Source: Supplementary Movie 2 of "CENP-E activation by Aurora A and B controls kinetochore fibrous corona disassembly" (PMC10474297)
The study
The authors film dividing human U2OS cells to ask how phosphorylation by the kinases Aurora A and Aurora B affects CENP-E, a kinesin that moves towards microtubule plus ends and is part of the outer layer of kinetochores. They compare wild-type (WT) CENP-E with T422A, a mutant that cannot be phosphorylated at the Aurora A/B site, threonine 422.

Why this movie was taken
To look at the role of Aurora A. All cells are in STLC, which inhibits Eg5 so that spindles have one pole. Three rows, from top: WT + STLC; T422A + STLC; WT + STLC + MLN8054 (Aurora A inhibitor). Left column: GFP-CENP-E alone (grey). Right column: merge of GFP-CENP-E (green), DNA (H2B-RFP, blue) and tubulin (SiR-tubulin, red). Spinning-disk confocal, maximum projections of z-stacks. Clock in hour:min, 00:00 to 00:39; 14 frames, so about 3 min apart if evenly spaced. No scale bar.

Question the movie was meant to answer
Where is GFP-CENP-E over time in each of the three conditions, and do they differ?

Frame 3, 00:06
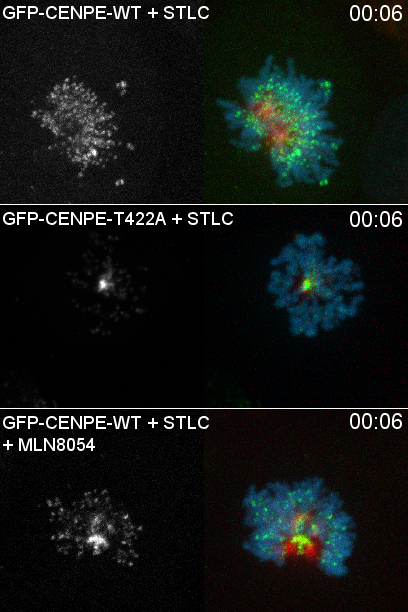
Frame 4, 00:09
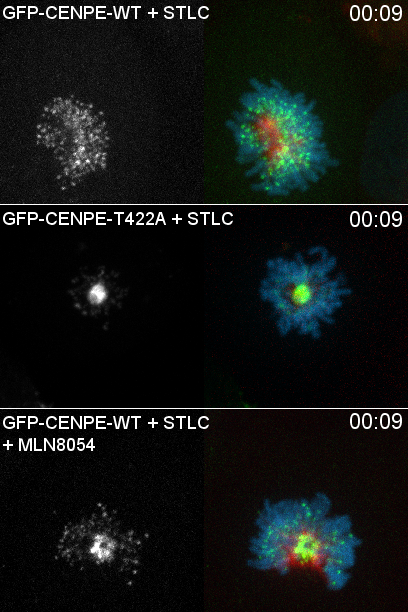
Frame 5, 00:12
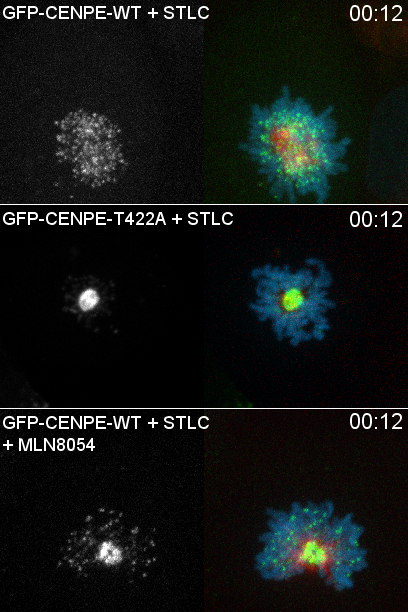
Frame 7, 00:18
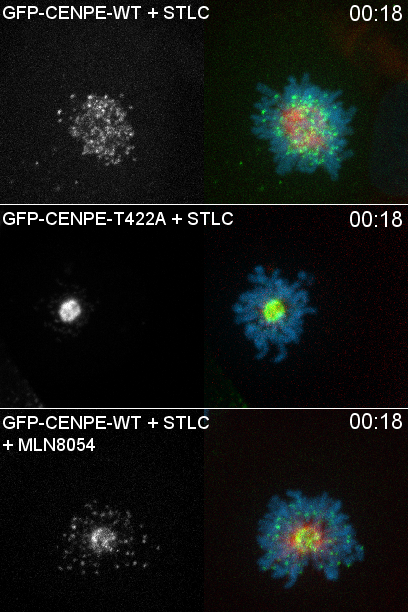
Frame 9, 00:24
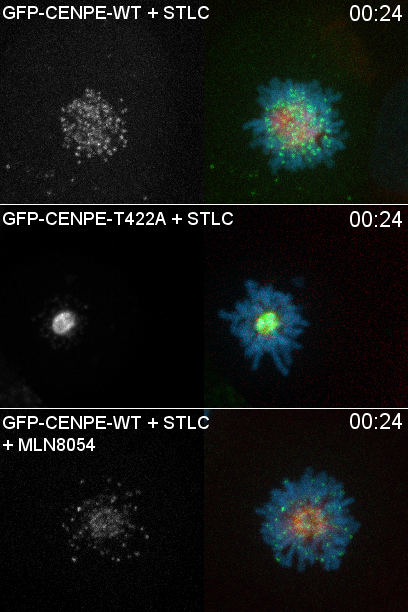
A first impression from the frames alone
The Aurora A-inhibited cell builds a polar CENP-E pool and then clears it with the drug still present. Seen: CENP-E forms a crescent at 00:06, an uneven ring at 00:09 and a compact body at 00:12. It then loosens from 00:18 and thins to a weak haze by 00:27-00:30. The aster stays tubulin-rich and outer kinetochores stay labelled, and the T422A ball does not empty. The earlier notes put the polar loss between 00:18 and 00:24 at nearly half, against about an eighth for kinetochores, so bleaching alone does not fit. Inference: Aurora A may set how fast the motor leaves, while a second route (Aurora B, residual Aurora A, or reduced delivery) eventually clears WT protein but cannot clear T422A. If the kinase and the site were simply equivalent, the two rows should match, and they do not.

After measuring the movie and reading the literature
Motor gathers at spindle pole, then leaves
In the one filmed cell with Aurora A blocked, the motor CENP-E piles up at the single spindle pole and mostly leaves within about 18 minutes, while in the one cell with a non-phosphorylatable mutant it stays; the source paper already reports this and suggests leftover Aurora B as the reason.

CENP-E is a plus-end motor of the kinetochore corona. The source paper proposes that Aurora A and B phosphorylate T422 to activate it, and that unphosphorylated CENP-E is carried to spindle poles by dynein and stays. The first reader noticed an Aurora A-inhibited cell that builds a polar pool and then loses it with drug present.

The mechanism cannot be tested here: no movie shows kinase activity, pT422, or separate delivery and exit. What is seen is one cell per condition.

The observation is confirmed in 1 of 1 MLN8054 cell. Crescent, ring, compact body and haze appear as described. Polar GFP peaks at 00:12 and keeps 26% at 00:30, or 32% with a tubulin-based centre. Kinetochore spots keep 80%, polar tubulin 82% and the T422A pool 81%. A wider disc also loses signal, so the pool is not merely spreading. Against complete selectivity, the untreated WT core and the diffuse MLN8054 signal each keep only about two thirds. General dimming may therefore add to the loss but does not account for it.

The interpretation is partly supported, and the authors already give it. A T422-dependent exit fits the contrast between rows. Whether that exit is Aurora B, residual Aurora A or helped by falling delivery is open. The paper's separating evidence is double inhibition leaving CENP-E at the pole, shown as one fixed cell without a count.

The paper reports the transient in about 58% of 28 MLN8054 cells and none of 32 controls. Fig. 1d shows this very cell. The text suggests Aurora B at nearby kinetochores. A reviewer asked why the steps are sequential, and the authors answered that kinetochores must approach the pole.

I tested that answer and got a mixed result. The open DNA sector closes from 70 to 0 degrees between 00:12 and 00:21, and spots 16-26 px from the pole rise from 6 to 13-14; both agree with the authors. Median distance changes little, and clearance starts before the gap shuts. My first distance test had excluded spots nearest the pole, so I no longer lean on it. Cell rolling could produce either pattern.

The MLN8054 transient could not be sought elsewhere: 0 of 3 opened movies use the drug. T422A polar retention recurs in 2 of 2 comparable movies, but poles in Movie 5 dim and fragment late, so 'does not empty' holds only to 00:39 here. Later work finds that Aurora A inhibition lowers Aurora B activity at polar kinetochores, a complication rather than a refutation.

Verdict: real, already in the source paper; only a single-cell decay curve is added.

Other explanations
1. Falling delivery with T422-independent exit. For: GFP outside the core falls little, so little is delivered late. Against: T422A delivery also dwindles (spots beyond 16 px: 28 at 00:06, 2 at 00:18) yet its pool stays in 1 of 1 cell. About 15% alone; it may contribute.
2. Residual Aurora A (250 nM MLN8054, 2 h before filming; about 58% of cells respond). For: partial inhibition could give slow exit. Against: the double-inhibition image, but ZM447439 at 4 uM might also touch Aurora A; the authors argue it is about 20-fold weaker there. Not excluded. About 20%.
3. Bleaching, focus or rotation. For: a general decline of up to a third (WT core, diffuse GFP). Against: kinetochores keep 80%, polar tubulin 82%, T422A core 81%, the MLN8054 pole 26-32%. About 5% as the whole cause; may exaggerate the loss.

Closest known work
Nearest: PMC10474297 (source, opened): same cell, same transient, same proposed Aurora B compensation. Left over: only a decay curve with internal controls for one cell.
PMC12540731 (opened at passages): U2OS T422A cells and acute MLN8054; inhibiting Aurora A lowers Aurora B activity at polar kinetochores, which complicates compensation; the passages read do not follow CENP-E leaving poles.
PMC10711656 (opened at passages): discusses Aurora A/B on T422 and dynein shedding to poles; no MLN8054 time course in the passages read.
PMC3030593 (not opened, search listing only): dynein-driven transport of kinetochore components to poles; different trigger.

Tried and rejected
Bleaching, drift, focus and saturation as full explanations. Redistribution without loss: rejected, the 24 px disc also falls. Dependence on the chosen pole centre: tested with a tubulin centre, loss still 68%. Repeated frames: none. My own earlier 'flat distance' argument: weakened, because a 16 px cutoff hid near spots. A check values for MLN frames 1, 2, 13, 14 were contaminated by the label; MLN frame 14 stays unusable. Gap angles in the small T422A cell depend on the annulus and are not used. Absolute intensities are not compared across rows (backgrounds about 15, 0, 2).

